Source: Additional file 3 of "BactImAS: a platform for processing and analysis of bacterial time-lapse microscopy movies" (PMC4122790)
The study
The authors present semi-automated software for outlining and tracking individual bacteria in time-lapse movies, and test it on Mycobacterium smegmatis. The strain is a dual-fluorescent ICL reporter (GFP for icl expression, constitutive DsRed2), grown in a custom-made microfluidic device. Flow medium was glucose-based for the first 29 h, then glucose was replaced with acetate.

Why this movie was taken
It overlays the segmentation on the phase-contrast channel, a single panel; fluorescence is not shown here. Coloured lines are drawn by the software and are not fluorescent markers: red outlines are automatic, green outlines are manual (corrections by the user, or annotation of newly divided cells). The user outlines the cell(s) of interest in the first frame. The paper notes that non-cell objects are also present in the images. Images were taken every 10 min; the printed clock runs from 00:00 to 36:30 h. No scale bar; the paper gives a pixel size of 0.129 µm, but whether it holds for this exported movie is unsure.

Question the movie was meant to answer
How well do the outlines follow individual cells over time, and when and where does the user have to intervene?

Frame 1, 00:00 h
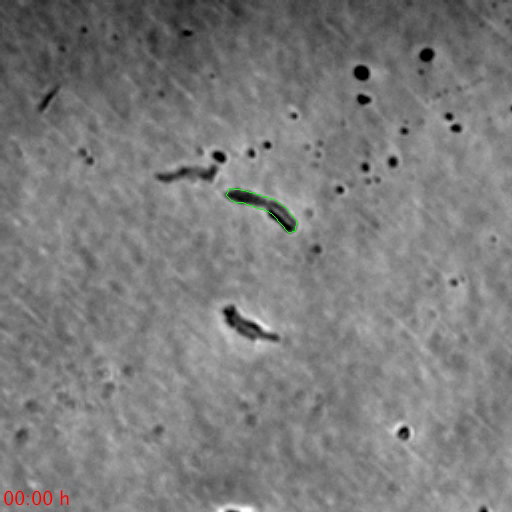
The system is a few *Mycobacterium smegmatis* rods fed by flowing medium, currently glucose. In other work, these bacteria grow by inserting new wall and mycolic-acid envelope near their poles, usually faster at the old pole, then septate and often snap into a V while the daughters stay attached. Because growth and division are uneven, sisters can differ in size and timing, so lineages must be followed cell by cell. At 29 h acetate replaces glucose. Cells growing on acetate need isocitrate lyase (ICL), which opens the glyoxylate shunt and spares two carbons from loss as CO2. GFP reports icl expression, but this phase-contrast view can show only growth, shape and division.

The founder chosen for tracking is a long, bent rod, dense toward both ends, with a paler zone at the bend near its middle. It may be approaching division, or may already be two attached daughters; phase contrast cannot show a septum reliably. The user drew its outline by hand, treating it as one cell. Of two irregular bodies nearby, neither tracked, only the lower also carries the constitutive DsRed in the companion recording, so it is probably one or a few living cells. The upper body shows no visible DsRed and is probably dead cells or debris. The scattered round dark bodies are probably not cells. Growth cannot be judged from one frame.

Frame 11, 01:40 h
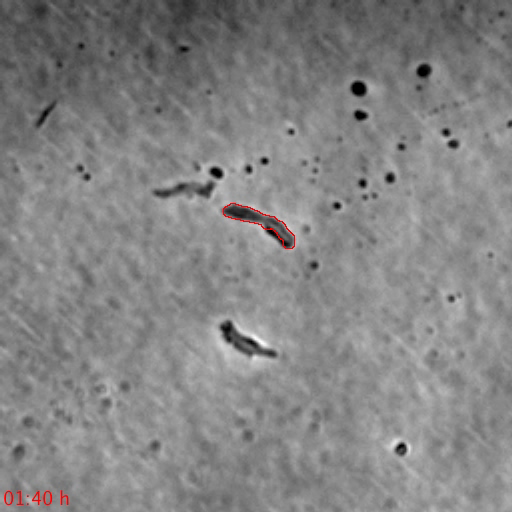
The founder shows no measurable growth over these 100 minutes. Its two ends stay about the same distance apart, the bend and paler middle persist, and no new constriction or separation appears. *M. smegmatis* in rich medium doubles in roughly three hours in other work, so an actively elongating rod should have lengthened visibly by now. The cell is probably in lag, adjusting its metabolism and envelope synthesis to the device and glucose medium, though injury or dormancy would look the same this early. The two neighbouring clumps are equally static, which fits a shared lag but would also fit non-viable cells. The whole field shifts together, so this is drift, not bacterial movement.

The software now outlines the founder automatically, but cuts inward along the dark inner flank of its distal half. That notch is a segmentation error, not a septum: the dark flank was there from the start. It may be a thicker or tilted part of the rod, or a second cell pressed alongside.

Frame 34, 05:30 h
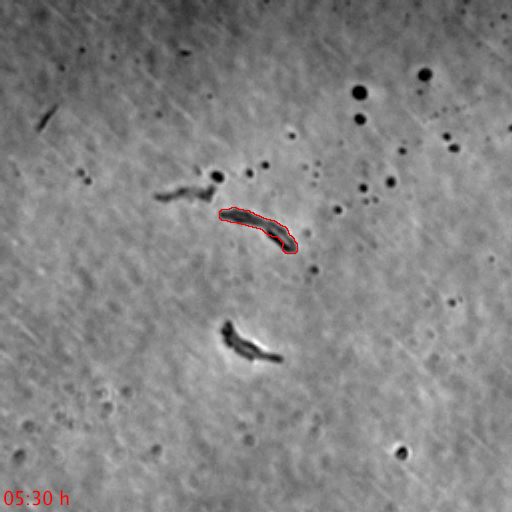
The founder has begun to elongate, though slowly at first. Allowing for drift, its end-to-end distance stays flat until about 02:20, then increases by roughly 9% by 05:30, gradually rather than in a jump and with a rate that is itself rising. This argues against the injury or dormancy I left open and fits a cell emerging from lag, still below the roughly three-hour doubling typical of rich medium. More of the gain is at the end nearer the upper clump, with a smaller one at the other. That matches the unequal polar wall insertion known in mycobacteria, but this cell's old pole is unknown, and the smaller gain is close to outline error.

The lower clump also lengthens, by about a tenth, including at its thin projecting tip, so it contains living, growing cells. The upper clump does not measurably change; as it shows no visible DsRed in the companion recording, this is probably dead material and not a cell recovering late.

The founder shows no new constriction or separation. The outline follows its extending ends but still excludes the dark inner flank, so its area is underestimated.

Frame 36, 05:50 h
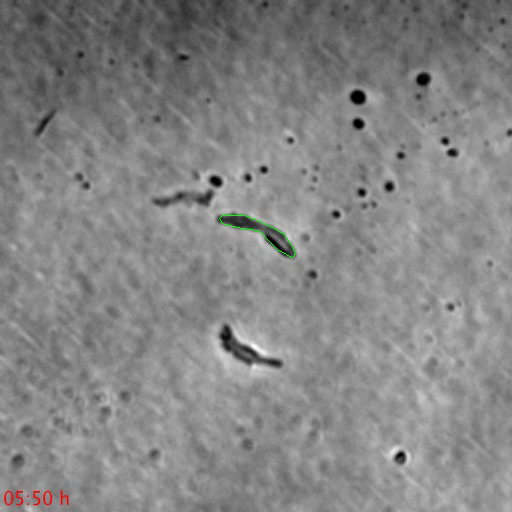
The founder probably lengthens slightly across these 20 minutes, by about 1-2%, which continues its accelerating growth but is close to measurement error. The bend, paler middle and dark inner flank all persist, and the neighbouring clumps keep their shapes.

At 05:40 every cell blurs into the background and no outline is drawn, then all return in the same positions and shapes apart from a small shared drift. That is a loss of focus, not a response of the bacteria. The user then redraws the founder by hand as one cell, now including the dark flank but drawn tighter at the ends, so the contour looks shorter even though the rod is not. Neither area nor contour length can be compared across this gap; the rod's own dark edges are the safer measure.

The new contour narrows at the paler bend, but the rod itself was already shaped that way. The narrowing is not evidence of fresh constriction, and whether this is one cell or two attached daughters remains open.

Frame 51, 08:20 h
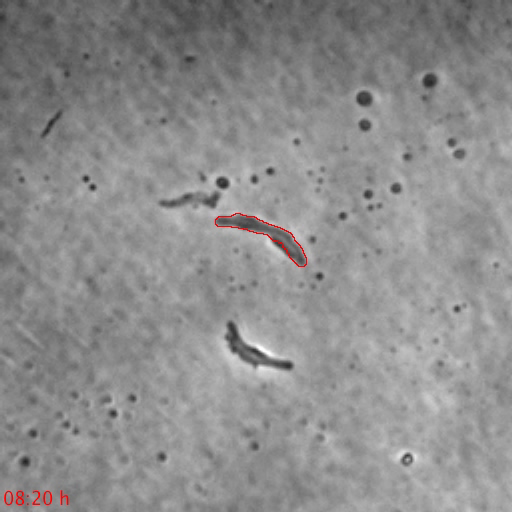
The founder has moved into faster, steady elongation on glucose. Comparing only the automatic contours, because the switch from the tighter hand-drawn one would inflate the gain, its end-to-end distance rises about 11% between 06:20 and 08:20. That is a little over twice its average rate between 01:40 and 05:30. The acceleration is gradual, already well under way by 06:20, and precedes the softer focus that pales every object. A cell leaving lag would do this as its biosynthesis and envelope assembly recover, though its length would still take about twelve hours to double.

Relative to fixed particles, both ends now advance by similar amounts. This weakens my earlier one-sided picture: both poles probably insert wall. No new constriction or separation appears, so one cell or two attached daughters remains open.

The lower clump also lengthens, by roughly 6%, at about half the founder's pace. The upper clump stays static.

The software again omits part of the inner flank, so length remains safer than area.

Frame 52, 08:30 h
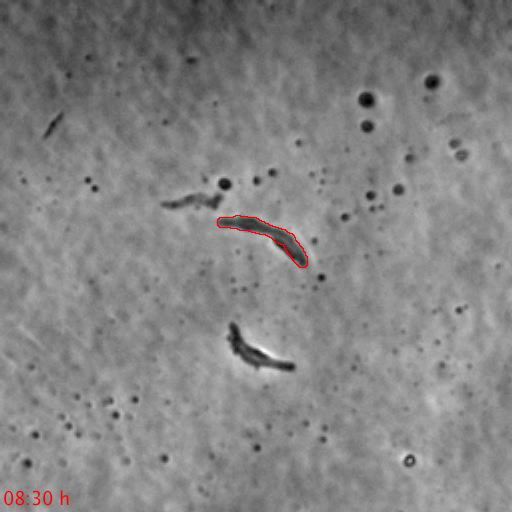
The founder shows no measurable change in these ten minutes, which is what its recent growth predicts: at about 6% per hour it would gain only around 1% in length, less than the wobble of the contour. Its two ends shift by nearly the same small amount as the neighbouring clumps and the fixed particles, so this is shared drift. The pause therefore says nothing against continued elongation on glucose.

The founder regains contrast together with the clumps and inert particles as focus sharpens. The earlier paling was therefore optical, not a loss of cytoplasmic density such as lysis would cause.

No new constriction, V-bend or separation appears, so one cell or two attached daughters remains unresolved. The automatic contour still leaves part of the dark inner flank outside, even in better focus, so that error probably reflects the rod's uneven density or a second cell pressed alongside more than blur.

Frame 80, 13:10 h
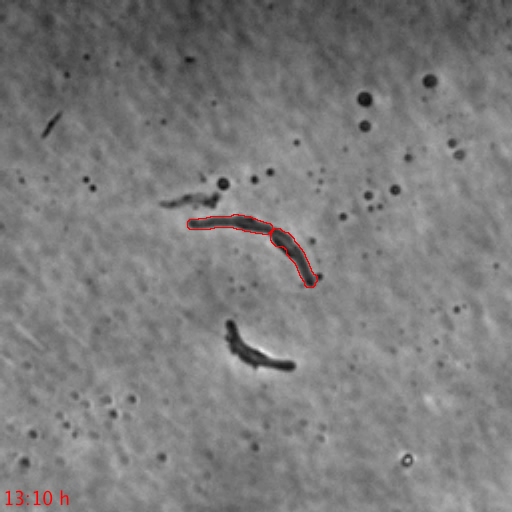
The founder is now followed as two attached daughters, both elongating. At 09:40 the user replaces its single contour with two, meeting at the paler bend, so a completed septum probably lies there. The rods stay end to end with no gap or abrupt V-snap, so the time of annotation need not be the time of septation.

Growth continues steadily on glucose, with the pair's end-to-end distance rising about 40% since 08:30. The junction, the swelling in the daughter nearer the upper clump and the other daughter's dark flank barely move, while both outer tips advance well beyond them. This is direct support for polar wall insertion, mainly at the outer poles, which are the older ones if the septum is at the bend. The daughter nearer the upper clump is longer and gains more, as unequal mycobacterial sisters often do.

The lower clump hardly lengthens and the upper stays static. The user redraws the lower daughter at 11:50 and 13:00, where its dark flank is dropped or its tip meets a particle, but by 13:10 the automatic contour partly includes the particle.

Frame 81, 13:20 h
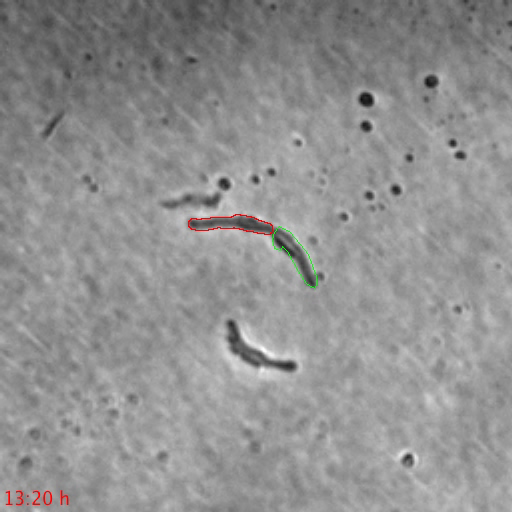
Neither daughter shows a measurable change in these ten minutes. At the pair's recent rate, their combined length should grow only about 1%, which is within outline error. The outer tips, junction and neighbouring clumps shift slightly with the fixed particles, so this is drift. The sisters stay end to end, with no gap or V-snap.

The user redraws the lower daughter by hand, leaving out the particle beside its tip and taking in more of the dark flank near the junction. The particle stays beside a smooth, tapering tip, so it is probably debris and not a bud or branch. The new contour also runs wide of the rod's outer side, so a change in area here would not be growth.

The small particles pale as the focus shifts, and a lighter streak now runs along the lower clump's thick middle. This probably marks rods lying side by side, supporting the view that it is a small group of cells, though a focus effect within one cell remains possible.

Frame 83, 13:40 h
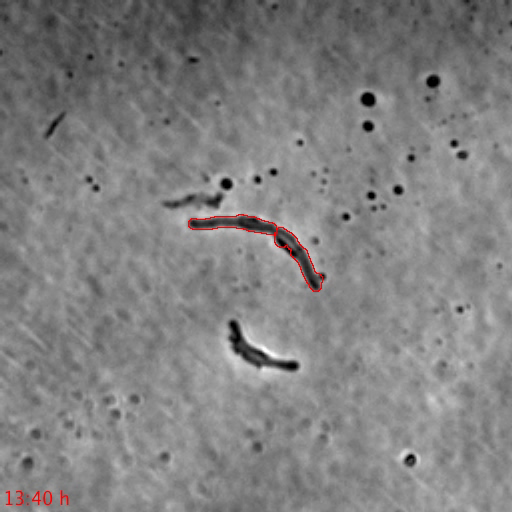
Both daughters are probably still elongating on glucose, though 20 minutes gives a gain barely above outline error. Relative to the fixed particles, both outer tips move slightly outward while the junction holds its place, adding roughly 2–3% to the pair's end-to-end distance. This matches the recent rate and fits continued wall insertion at the outer poles, but part of the lower daughter's gain may come from the return to automatic outlining. The sisters remain end to end, with no gap or V-snap, and neither clump measurably changes.

The particle beside the lower daughter stays with the other fixed particles as the tip edges past it, supporting debris over a bud, although a bud on non-growing side wall could also lag behind.

The manual correction lasts one frame: the software takes in the particle again by 13:30, drops the dark flank, then recovers part of it at 13:40. Those area changes are not growth. The cells and particles darken together as focus sharpens, so this is not evidence of denser cytoplasm.

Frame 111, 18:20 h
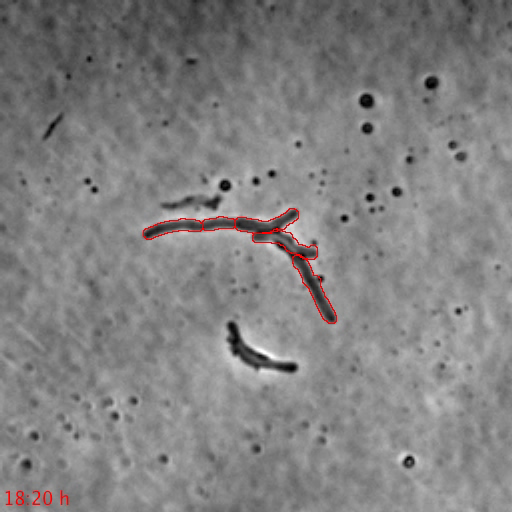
The two daughters have produced five cells, all still on glucose. Both are annotated as divided at 15:10, and the outer cell nearer the upper clump again at 17:20, after which its outer sister becomes clearly longer. That second round follows so closely that some septa probably existed before they were annotated.

Inner poles now elongate too. The inner end of the daughter nearer the upper clump bulges past the old junction from about 14:30, and a knob appears at the new junction in the lower half by 15:10; from about 16:00 both become clear arms, and the lower inner cell also extends beneath its neighbour. Poles at the 09:40 junction therefore start growing about five hours after annotation. In other work new poles lag about three hours before fast growth, and freeing them from a sister does not abolish the lag (PMC6978421), so pole maturation is a likely cause; contact with the sister probably deflects the growth sideways. The gradual extension argues against a V-snap, and a true branch is less likely. Outer poles still advance. Summed cell length rises roughly 80%, but end-to-end distance only about 45%, because the cells now overlap.

Neither clump measurably grows, so the lower one's earlier growth has stalled. The dark flank remains partly unassigned, perhaps an overlapping cell end.

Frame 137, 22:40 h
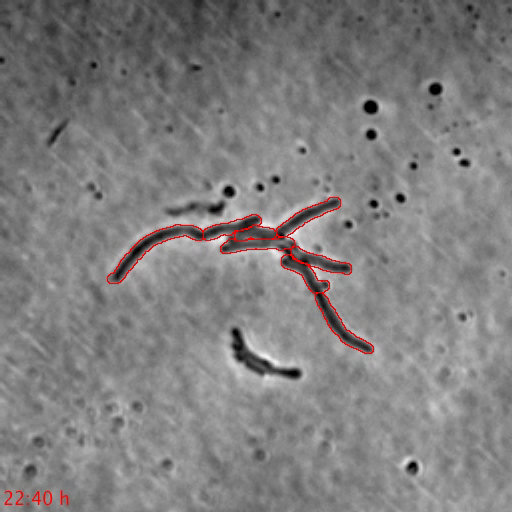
The microcolony is in sustained growth on glucose, with the five cells becoming eight. Both inner cells and the lower outer cell are each split into two contours by hand at 20:10, about five hours after the previous round; the shared time is that of the user's correction, so septation need not have been simultaneous. The younger pair nearest the upper clump roughly doubles in length without an annotated division, consistent with its later birth. Summed cell length rises about 80%, a doubling time near five hours.

Growing poles continue to slip past one another. From 21:10 the shorter of that pair pushes its inner pole over its neighbour, while the long outer cells curve as their tips advance. Elongation against attached neighbours, plus surface drag, probably causes this. The oblique arm is now a separate cell, modest further evidence against a branch.

The lower inner cell extends a pole back through the formerly unassigned dark flank, which was therefore probably an overlapping cell end. Its side "bud" is the fixed particle recaptured by the contour. Both clumps remain static despite the same medium.

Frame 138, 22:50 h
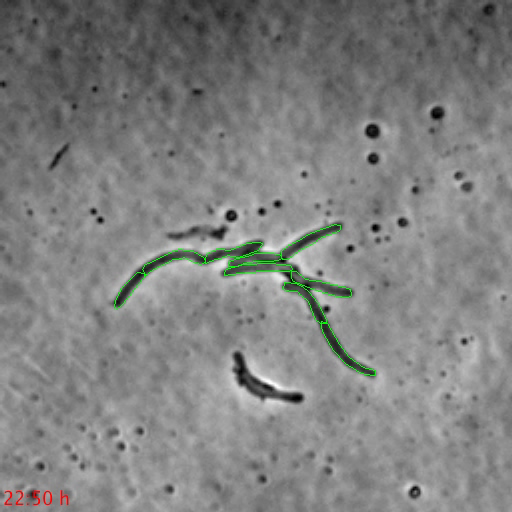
The long outer cell nearest the upper clump has now been annotated as divided, bringing the microcolony to nine cells. It was born by about 17:30, so its cycle lasted roughly five and a half hours on glucose, close to the colony's doubling time. Its combined length hardly changes, as septation partitions an already elongated rod. The new outer daughter is the shorter one, at about 40% of the total. In other work the old-pole daughter is usually longer, so this cell may be an exception, or the division may be drawn off the true septum. The daughters stay end to end with no V-snap, and their shorter sister remains undivided.

Other apparent length changes come from redrawing every contour by hand after a large shift shared with the clumps and fixed particles. Leaving the particle out of the lower inner cell shows smooth side wall beside it, further support for debris over a bud. A dark patch at the crowded centre stays unassigned, probably overlapping cell ends. Both clumps remain static.

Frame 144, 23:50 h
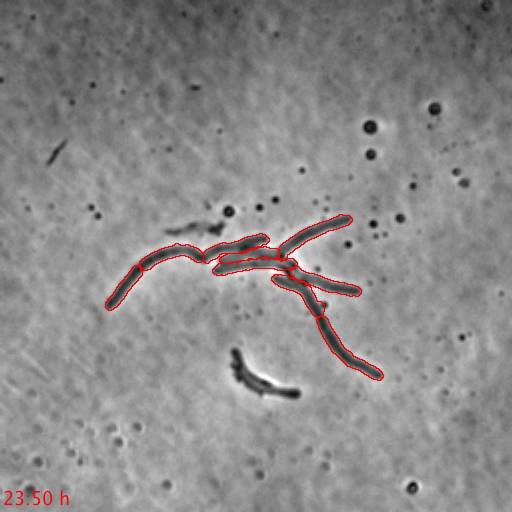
The microcolony stays at nine cells and spends this hour elongating on glucose, between rounds of division. Most cells gain roughly 10–20% in length, consistent with a doubling time near five hours. Relative to the fixed particles, free tips advance gradually while attached junctions hold still, as expected if wall is added at the poles.

The inner sister of the newly annotated pair is the exception: both its ends abut neighbours and it hardly lengthens, while the short outer sister extends from its free pole. Newly formed poles often start growing late in other mycobacterial work, which could explain this, although blockage by attached neighbours or a misplaced boundary remains possible. The crowded inner cells continue to slide past one another, with no V-snap.

The return to automatic outlines widens every cell, recaptures the particle, and extends one inner cell abruptly into the dark central patch; those jumps are not growth. Both clumps remain static.

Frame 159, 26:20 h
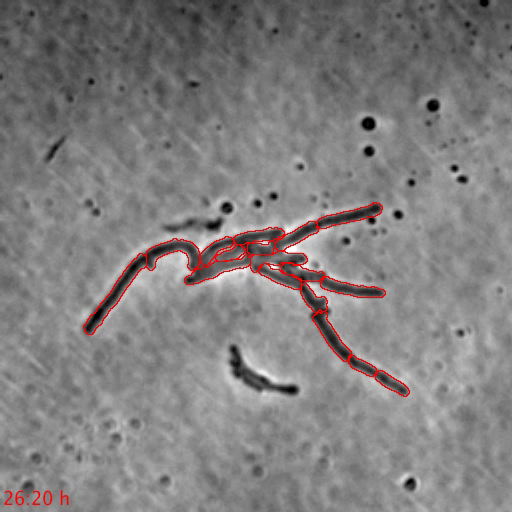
The microcolony is in a broad round of division on glucose, rising from nine cells to seventeen. Five of the six cells annotated at 20:10 are divided by 24:20 and the sixth by 25:30, a cycle of about four to five hours. The short sister nearest the upper clump also divides by 25:30, roughly eight hours after birth. The lower outermost cell's tip-side daughter splits again 80 minutes after its own birth is annotated, so one septum was probably drawn late. Summed length rises about 35%, a doubling time of five to six hours; division is partitioning steady growth.

The 22:50 pair remains undivided. Its short outer daughter nearly doubles in length, mostly from the free tip, and overtakes its sister. That fits the faster growth of old-pole cells in other mycobacterial work. The hemmed-in sister lengthens modestly: its inner end hooks sharply, probably buckling between neighbours, while its outward pole starts to sprout sideways past the junction as another cell's pole slides beneath it.

One central contour is shrunken and irregular, probably a segmentation failure rather than cell shrinkage. Both clumps remain static.

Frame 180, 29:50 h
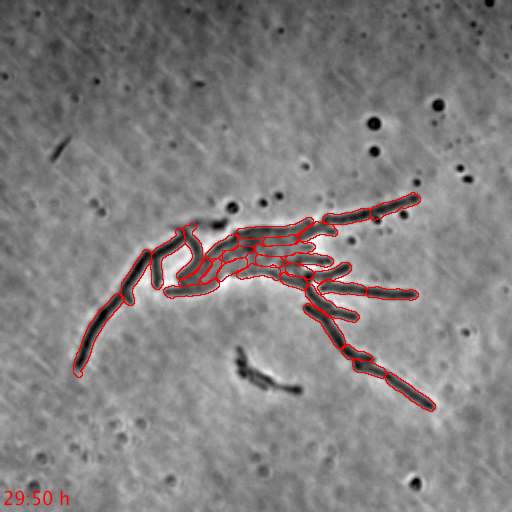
The microcolony passes from its last glucose growth into the first hour on acetate, rising from seventeen outlined cells to about thirty; crowding makes the count approximate. Outlined area rises only about 50%, so mean cell size falls or late-drawn divisions are catching up.

Acetate takes effect within this hour. In the companion recording, marked as acetate from 28:50, the icl-driven GFP is flat until about 29:10 and roughly 65% higher across the colony by 29:50. Most free tips keep advancing, but the end pair of the uppermost chain, which had lengthened steadily, stops at about 29:30. That is a cell-specific arrest at the time of the switch.

The 22:50 sisters divide close together: the outer one by 26:50 and the hemmed-in one by 27:40, with its boundary redrawn at the arch's apex at 28:20. The arch sharpens there gradually over about an hour, which fits folding at a septum under compression better than a V-snap. Its outward pole, formed at the 22:50 division, now lengthens sideways past its neighbour, as a delayed new pole would.

Both clumps remain static. Contour spurs at the outermost tip and beside the upper clump are not growth.

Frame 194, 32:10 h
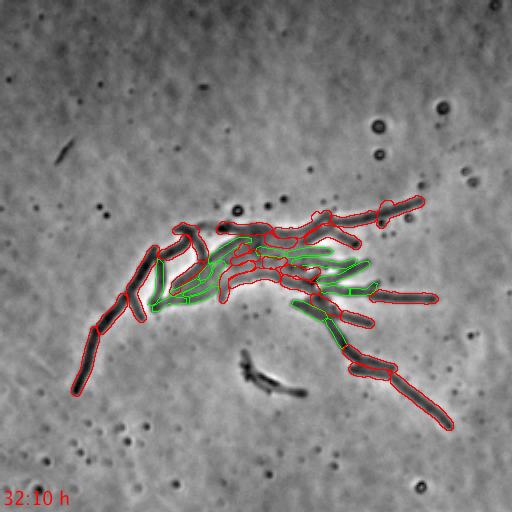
Most of the colony keeps growing up to three hours after the scheduled acetate switch, so a synchronous, prolonged arrest is unlikely. Most free tips advance steadily, and measurable outer cells gain roughly 25-35% in length, implying doubling in about five to seven hours. Carbon use has adapted quickly: over the same interval the companion recording shows icl-driven GFP climbing to four or five times its glucose level in most cells.

The attached pair at the far end of the uppermost chain is the exception: it gains no measurable length throughout. It also barely induces GFP, at well under half the level of other chain ends, while its constitutive DsRed keeps brightening. The pair therefore probably still makes protein but no longer dilutes it by growth. This suggests cell-to-cell variation in adapting; injury or death of both cells fits less well.

The outermost cell nearest the upper clump is divided by 30:40, under four hours after its birth was annotated. Two poles meet by 30:10 and push outward together, while another hooks out of the colony's lower edge from about 31:00. This gradual deflection fits polar growth under crowding.

Both clumps remain static; one contour now probably includes part of the upper clump. Shrunken central outlines and spurs are segmentation errors, despite extensive manual correction.

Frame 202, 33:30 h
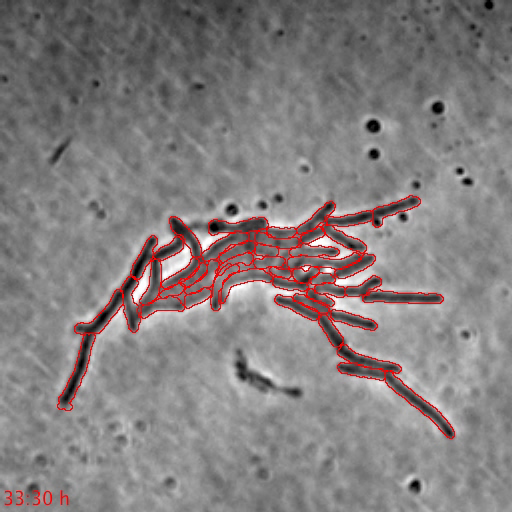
Most of the colony keeps growing four and a half hours after the scheduled acetate switch. Measurable outer cells gain roughly 10-20% in 80 minutes, broadly the previous pace, and GFP stays strongly induced in the companion recording, so the glyoxylate shunt is probably supporting growth.

Crowded poles keep escaping sideways. In the chain opposite the static pair, the second-to-last cell pushes a pole past its neighbour from 33:00, while the end cell moves outward. Automatic tracking first gives this arm to the end cell; the user reassigns it by 33:20. Higher in that chain, one of the two poles that met earlier slides outward past the other, and the next rod is annotated as divided by 32:40.

The uppermost pair still does not lengthen. Its cells descend from the oblique arm and grew until about 29:30, so they are colony members, and the body their contours sometimes take in is a separate fixed particle. Their GFP remains low while their DsRed is now the brightest in the colony, as expected if synthesis continues without dilution by growth.

The lower clump stays static. Spurs at free tips and redrawn central boundaries are not growth.

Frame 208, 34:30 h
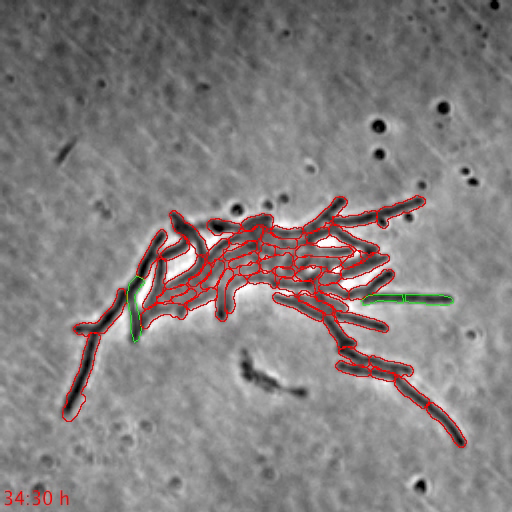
The colony is still completing cell cycles about five and a half hours after the scheduled acetate switch, so carbon use probably supports division as well as elongation. In the chain extending toward the lower clump, the end cell and the two side-by-side rods above it are all outlined as divided by 34:00, and the long straight free rod nearby by 34:30. The 34:00 set coincides with extensive manual correction, so septation need not have been simultaneous. The end cell's outer daughter is longer, as expected for the daughter with the older pole.

The end cell and the straight rod gain roughly 8–13% before partitioning, close to the earlier pace. The hooked pole at the lower edge and other deflected tips keep advancing outward. The user repeatedly redraws one such arm together with a neighbouring chain segment, implying a single bent cell.

The uppermost pair and lower clump remain static. Beside the upper clump, one contour becomes two without clear growth, so that is weak evidence of division.

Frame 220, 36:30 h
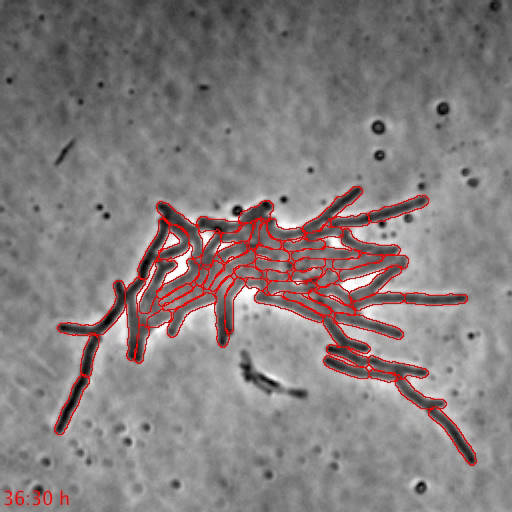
The colony, now outlined as more than sixty cells, is still growing at the end of the movie, seven and a half hours after the scheduled acetate switch. Clearly outlined free cells gain roughly 25-30% in two hours, a doubling time of about five to six hours and close to that on glucose. With icl-driven GFP high in most cells of the companion recording, acetate probably sustains growth.

In the straight free rod, the junction stays put while both far tips advance, so its recent poles lag. In the end pair of the chain near the lower clump, the inner sister instead pushes its junction pole past the outer one, clearly so by 36:10. New-pole delay therefore varies. The opposite end cell is divided by 34:50, its outer daughter longer.

The hooked pole is redrawn by 36:10 as two parallel rods, so it was probably more than one cell. Crowded cells also turn upward beneath the upper clump. The uppermost pair barely lengthens, but its tip creeps outward by a few percent of the pair's length after about 35:00 and its GFP rises by roughly half to two-thirds over the last hour or so, which fits late adaptation more than permanent injury. Its adjoining body remains a separate spot, probably debris. Isolated rods track well, but the overlapping centre still needs extensive manual redrawing.

